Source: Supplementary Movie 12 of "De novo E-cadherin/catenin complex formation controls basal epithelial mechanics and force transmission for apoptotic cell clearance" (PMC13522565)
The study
The authors film living zebrafish embryos at blastula to gastrula stages, in which the outer surface epithelium can engulf dying cells, and test what the adhesion receptor E-cadherin and its partner proteins do in this process.

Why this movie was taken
It varies E-cadherin in the dying cells only. Donor embryos received bax mRNA to induce apoptosis and Lyn-tdTomato mRNA (red, plasma membrane), with or without E-cadherin morpholino (MO, which lowers E-cadherin). Their cells were transplanted at about 4 to 4.5 h post fertilization into uninjected hosts expressing Lifeact-GFP (cyan, F-actin); the MO donors also came from the Lifeact-GFP line. Left column: host with control apoptotic cells; right: host with E-cadherin MO apoptotic cells. Top row: surface epithelium; bottom row: embryo interior. Confocal live imaging; the printed clock (read as h:min:s) runs from 0 to about 59 min. Scale bar 50 µm.

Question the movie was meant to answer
Does the E-cadherin level of the apoptotic cells affect where they go over time and whether the host epithelium takes them up?

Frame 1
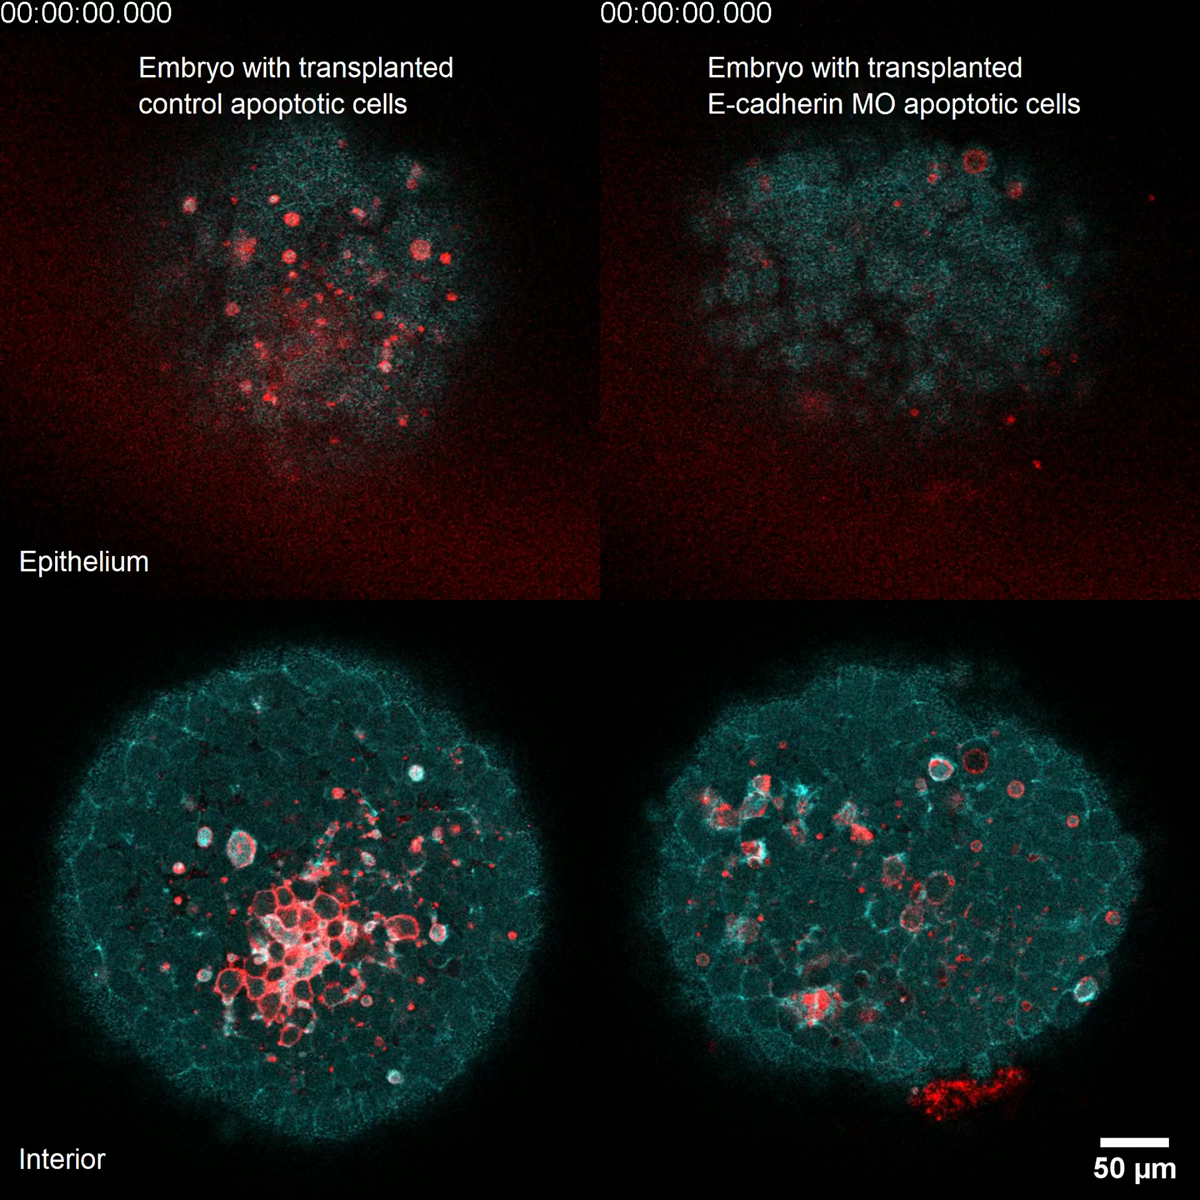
The zebrafish embryo at this stage is a mound of loosely motile deep cells beneath a thin surface epithelium, the enveloping layer. Professional phagocytes have not yet formed, and earlier work shows that these epithelial cells clear dying neighbours by recognising exposed phosphatidylserine and extending actin-driven phagocytic cups. E-cadherin normally holds deep cells to each other and to the epithelium (PMC3008747). Here it is lowered only in the dying donor cells, testing whether a corpse needs its own E-cadherin to reach the epithelium and be taken up.

Apoptosis is already under way. In the control host, many donor cells still form a cohesive interior cluster with shared, polygonal Lyn-tdTomato borders, while rounded cells and small bodies scatter around it; numerous compact particles already lie at the epithelial level. The E-cadherin MO donor cells sit as singles and small clumps, consistent with weakened adhesion, and few particles lie at the surface. A donor-labelled mass outside that embryo is probably material lost from the graft.

The hosts therefore start unequal: the control interior holds about 1.6 times more donor-labelled area, and its surface about five times more bodies, perhaps through graft size, placement or imaging depth as well as E-cadherin. No phagocytic cup is resolved, so surface position does not yet prove uptake. Lifeact fills the control donors about as strongly as host cells, so in either embryo Lifeact around a corpse may be the donor's own actin.

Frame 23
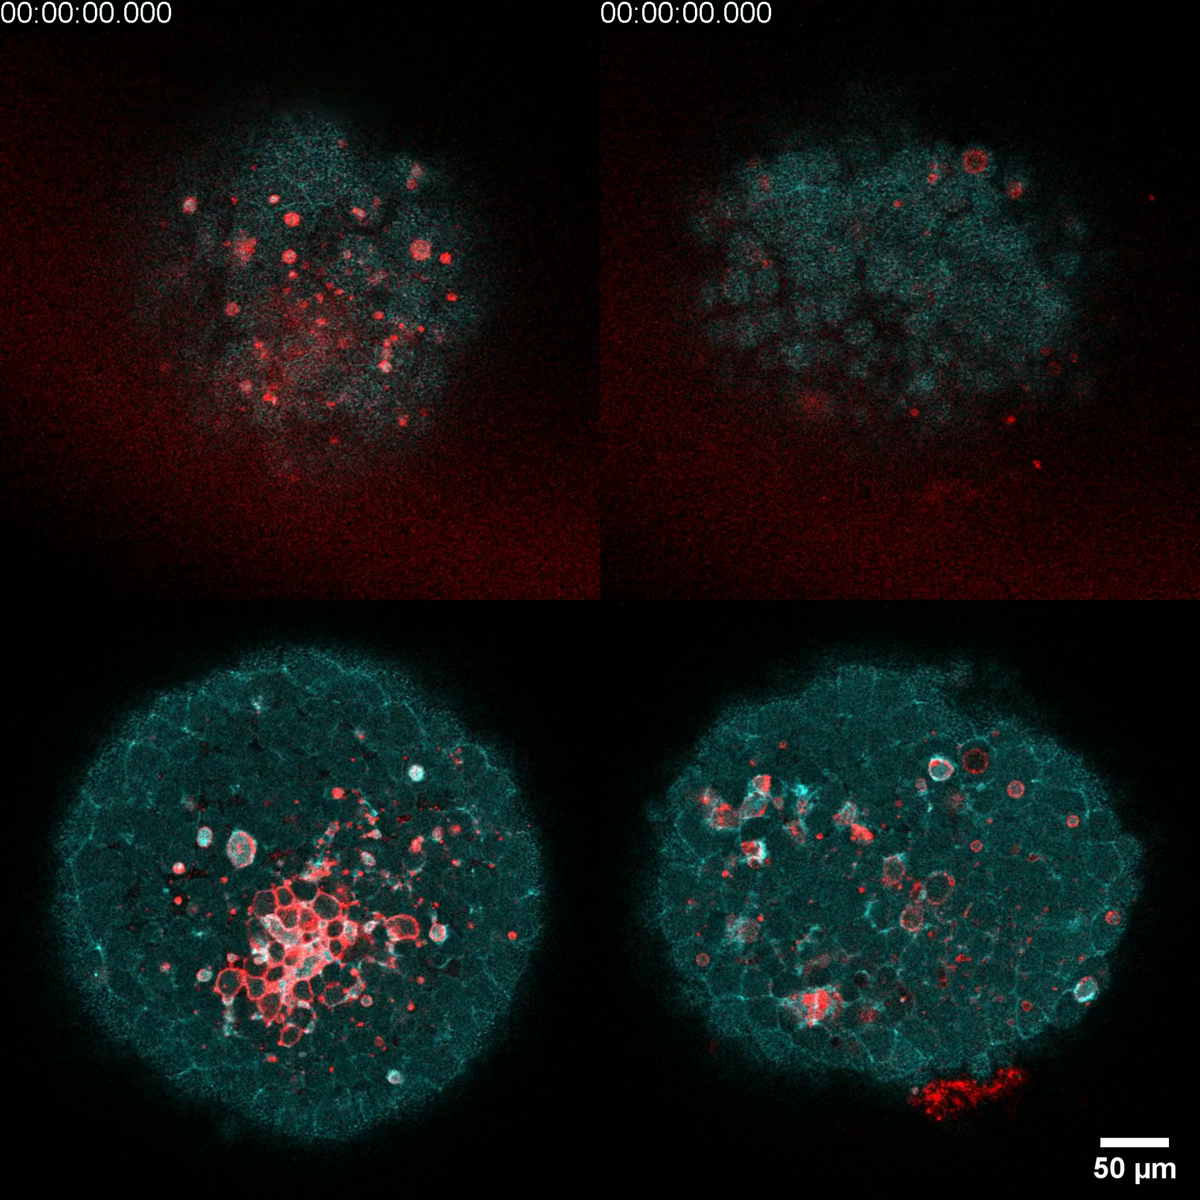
Neither embryo has changed, because the clock still reads zero and every donor cell, fragment and host cell border keeps its place. No biological time has passed, so this stillness does not mean that the corpses are immobile or that the epithelium is failing to engulf them.

The held starting state does add one caution. At the edge of the MO host, a large rounded donor cell and its smaller neighbour appear at matching positions in both the surface and interior views. They probably span both depths or lie where the two optical sections overlap, so even the few MO cells seen at the epithelial level are not clearly inside epithelial cells. Uptake would be better supported by a corpse staying with one epithelial cell, enclosed by that cell's actin, as the deep cells beneath move independently.

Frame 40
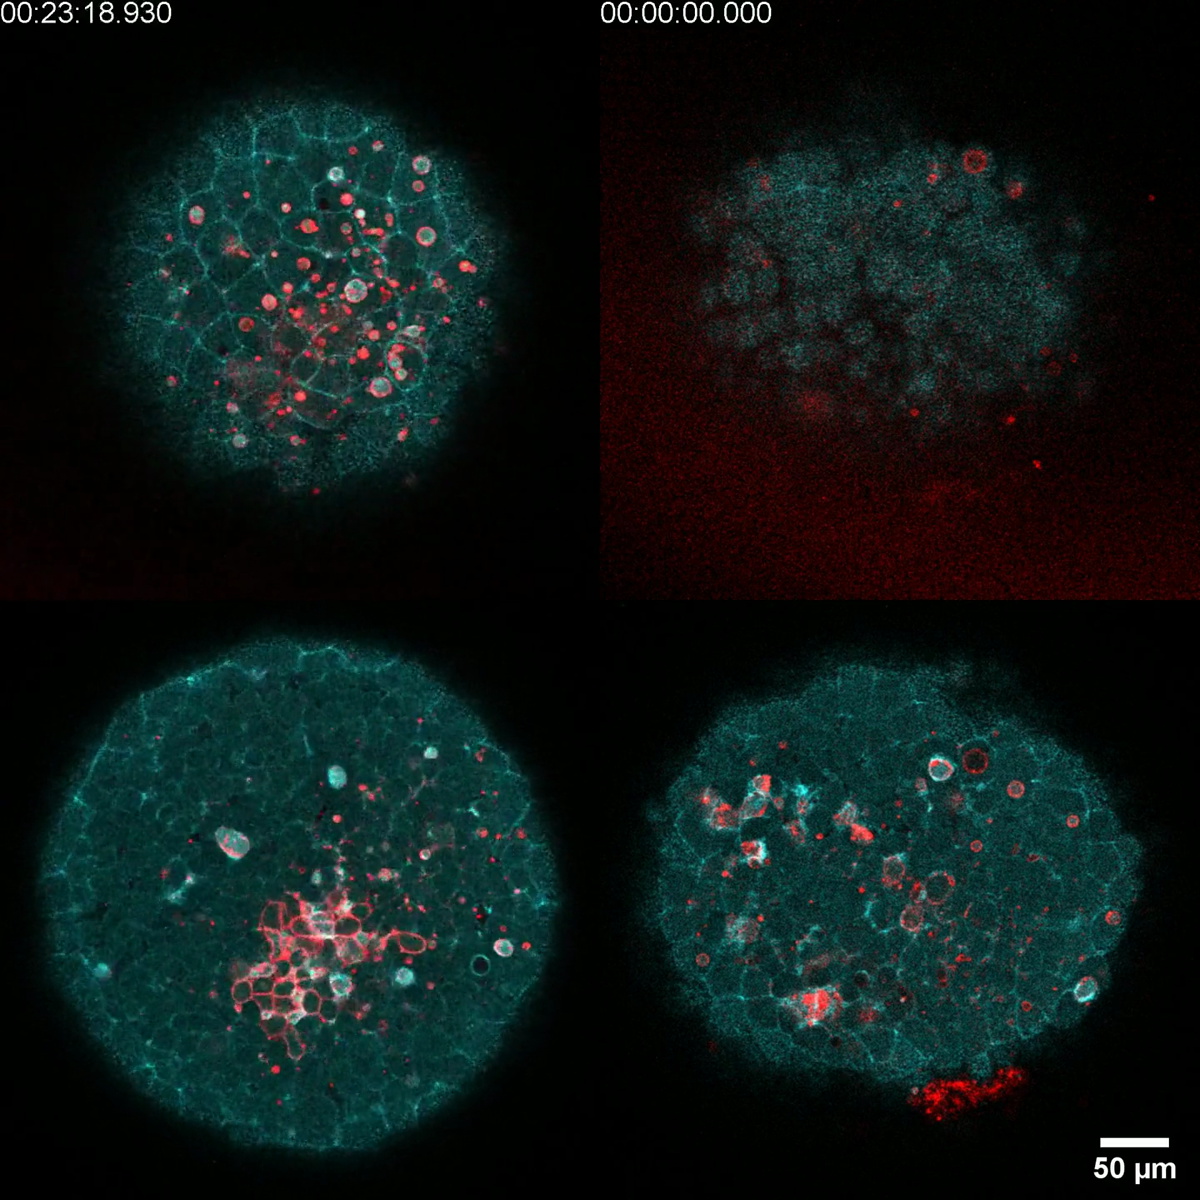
In the control host, the surface epithelium is accumulating apoptotic bodies and probably holding them. Over 23 minutes the Lyn-tdTomato bodies at its level rise from about 70 to 120, mostly in the first 10 minutes as its polygonal cell borders also come into view. Several keep nearly the same place relative to their neighbours. The clearest transfer is a cell-sized corpse about 20 µm across. It is distinct in the interior beside the donor cluster at about 5 to 7 minutes and fades there by 8 to 10, just as a corpse appears at nearly the same lateral position at the surface and stays. The adjacent cluster remains in view, so a uniform shift in depth explains this poorly.

Lifeact fills that corpse as well as marking its rim, and clustered donor cells are Lifeact-labelled too, so this actin is probably at least partly the donor's own. It does not show that a host cup has closed. Late on, curved actin borders a small group of corpses, which could be a cup or simply the outline of the cell holding them.

Below, the cohesive donor cluster thins and nearby fragments become sparser, as expected if corpses move outward. However, both optical sections widen, so a shift in depth probably contributes.

The MO host's clock remains at zero and its image is held, so it offers no comparison yet.

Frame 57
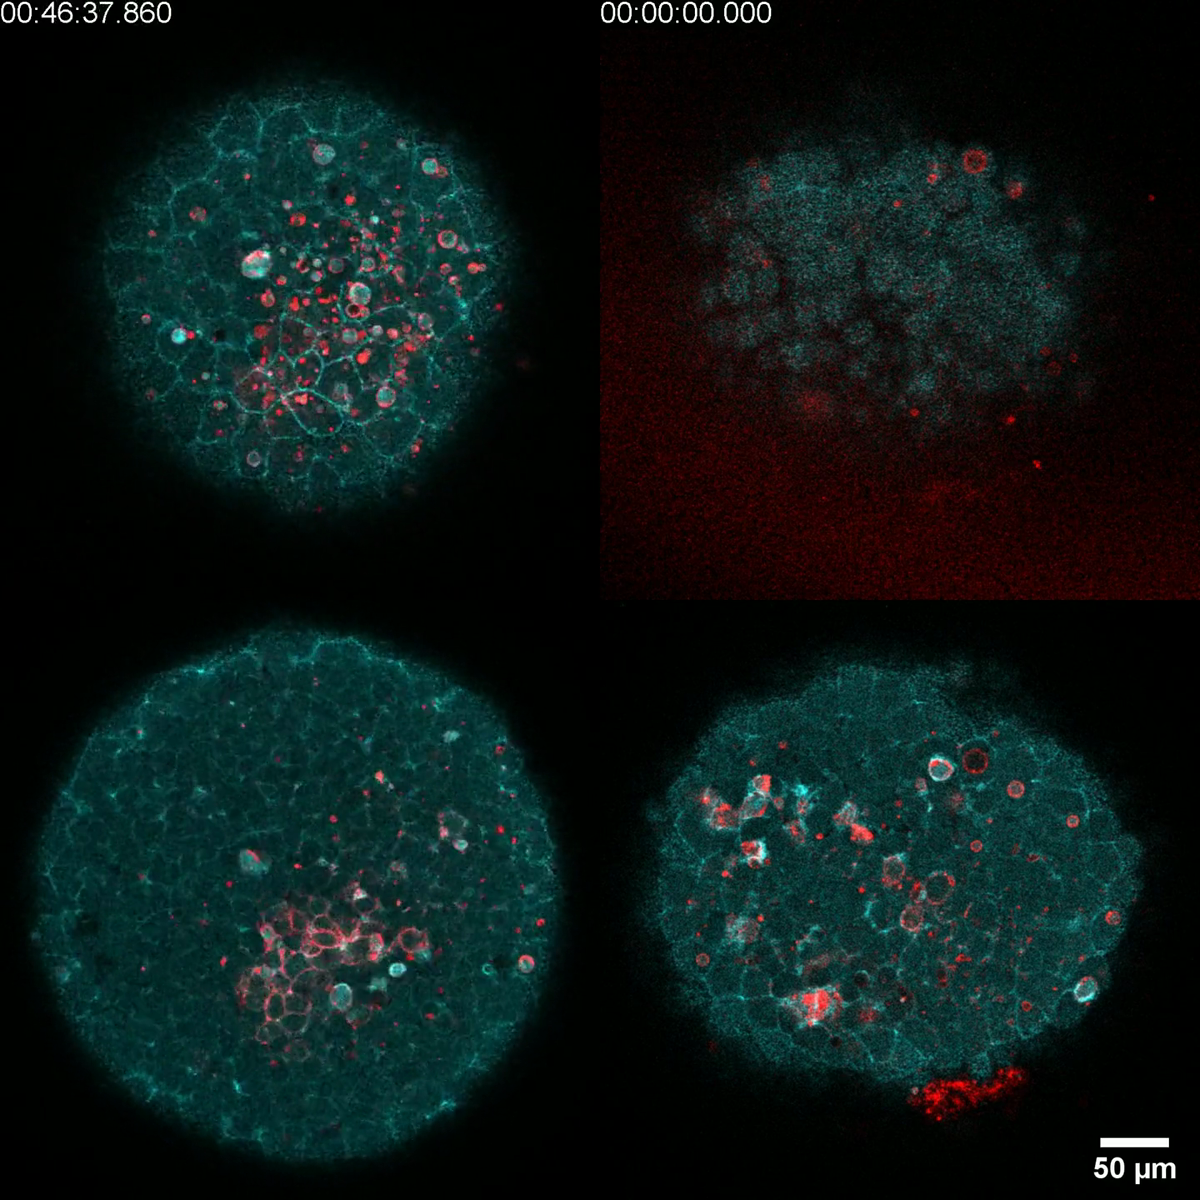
The control host's surface epithelium is still gathering apoptotic bodies and holding on to them, but the newcomers are mostly small. The number of large bodies at its level stays near 20, while pieces below about 6 µm become much more common, so held corpses may be fragmenting or small debris may be arriving. The large corpse that rose early has stayed in nearly the same place among its neighbours for over 30 minutes. This persistence supports capture, but phagosome closure remains unresolved. Many small bodies now lie within or beneath strongly outlined epithelial cells, so one cell may be holding several fragments.

The best sign of further outward transfer is a round, Lifeact-rich body with a little donor membrane, away from the cluster. It shows at both depths at 23 minutes; its interior profile then fades and is gone by about 37 minutes, while its surface profile enlarges and stays. Another large Lifeact-rich body is less clear: donor membrane has lain hazily above it since the start, and it turns into a compact surface profile only at about 41 minutes, as its interior profile dims. It may simply span both depths.

The interior cluster fades but keeps polygonal contacts, so many donor cells probably have not yet fragmented. The MO host remains a held image, so E-cadherin's effect over time cannot be judged.

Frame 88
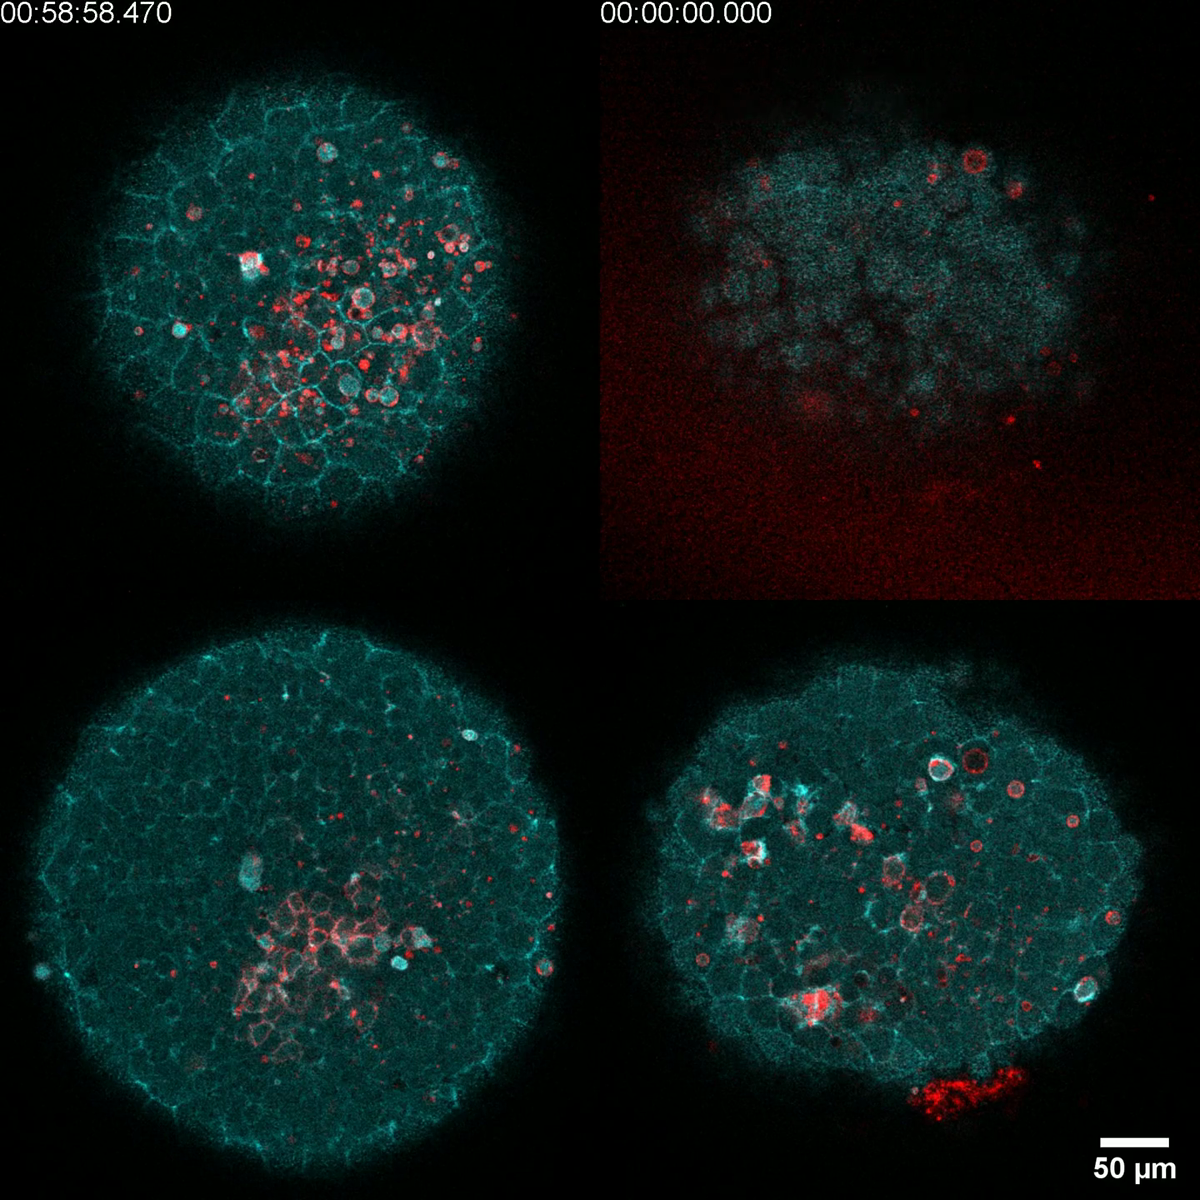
In the control host, the surface epithelium keeps its load of apoptotic bodies and probably gains more from below. A large, oval Lifeact-rich body gives another sign of transfer: faint at the surface earlier and distinct in the interior beneath, at the edge of the donor cluster, it is now prominent at the epithelial level while its interior profile is nearly gone. A nearby Lifeact-rich body stays in the interior, so a uniform focal shift explains this less easily.

The large body that seemed to span both depths still does: its interior profile recovers and elongates while its surface profile stays, becoming compact and angular with donor membrane at one side, perhaps through contraction or remodelling.

The long-held corpse keeps its place and its Lifeact, and small fragments now crowd within several epithelial outlines. This fits multiple phagosomes per cell, though fragments underneath would look similar. Many donor cells remain clustered inside, so clearance is incomplete at 59 minutes. The interior has lost over half of its donor-labelled area, but depth change and fading of the label may explain part of that. The MO host is still held at zero.

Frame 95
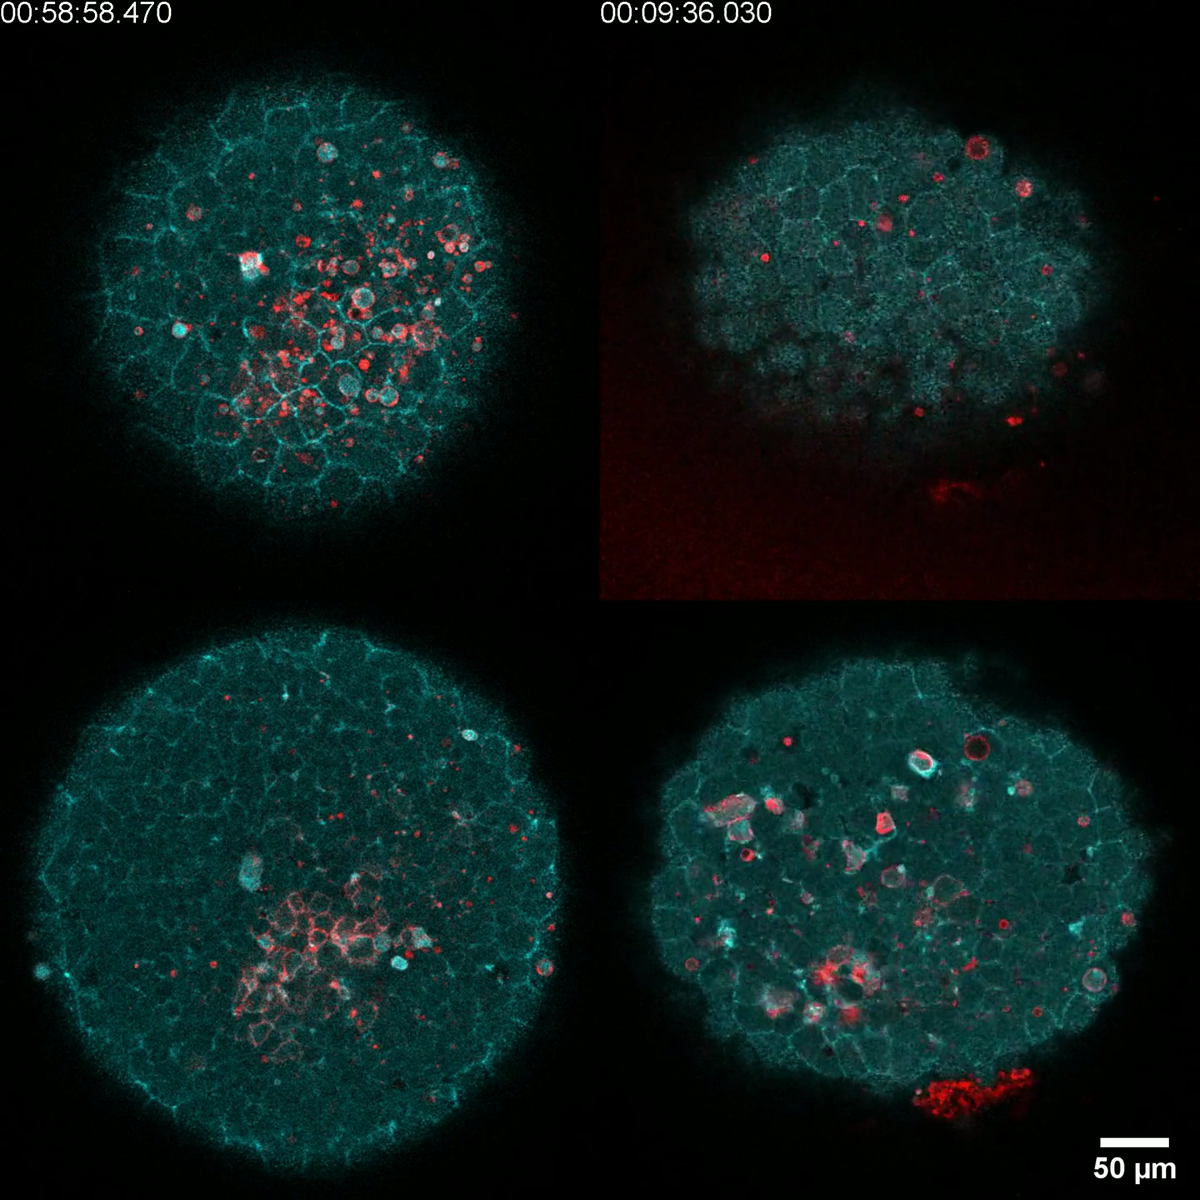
The E-cadherin MO donor cells are active inside the host, but few corpses reach its surface epithelium in these first 10 minutes. In the interior, Lifeact-rich donor cells change shape and shift position within minutes. Several become angular or compact, and the large lower clump loosens into pieces around an unlabelled area. This probably combines weak cohesion with actomyosin-driven apoptotic blebbing or movement, and displacement by deep cells may contribute. Because these donors carry Lifeact, their actin rims do not identify host phagocytic cups.

At the surface, separate rounded profiles give way to polygonal cell borders from about 4 minutes. The epithelium is probably flattening or the section is cutting below its domed apical faces, so the earlier scarcity of surface particles was partly a matter of depth. Even with borders resolved, only scattered small bodies lie among them, far fewer than in the control. The large rounded edge cell still appears at both depths, without evident enclosure. Reduced transfer is plausible, but the unequal grafts and short interval leave it unproven.

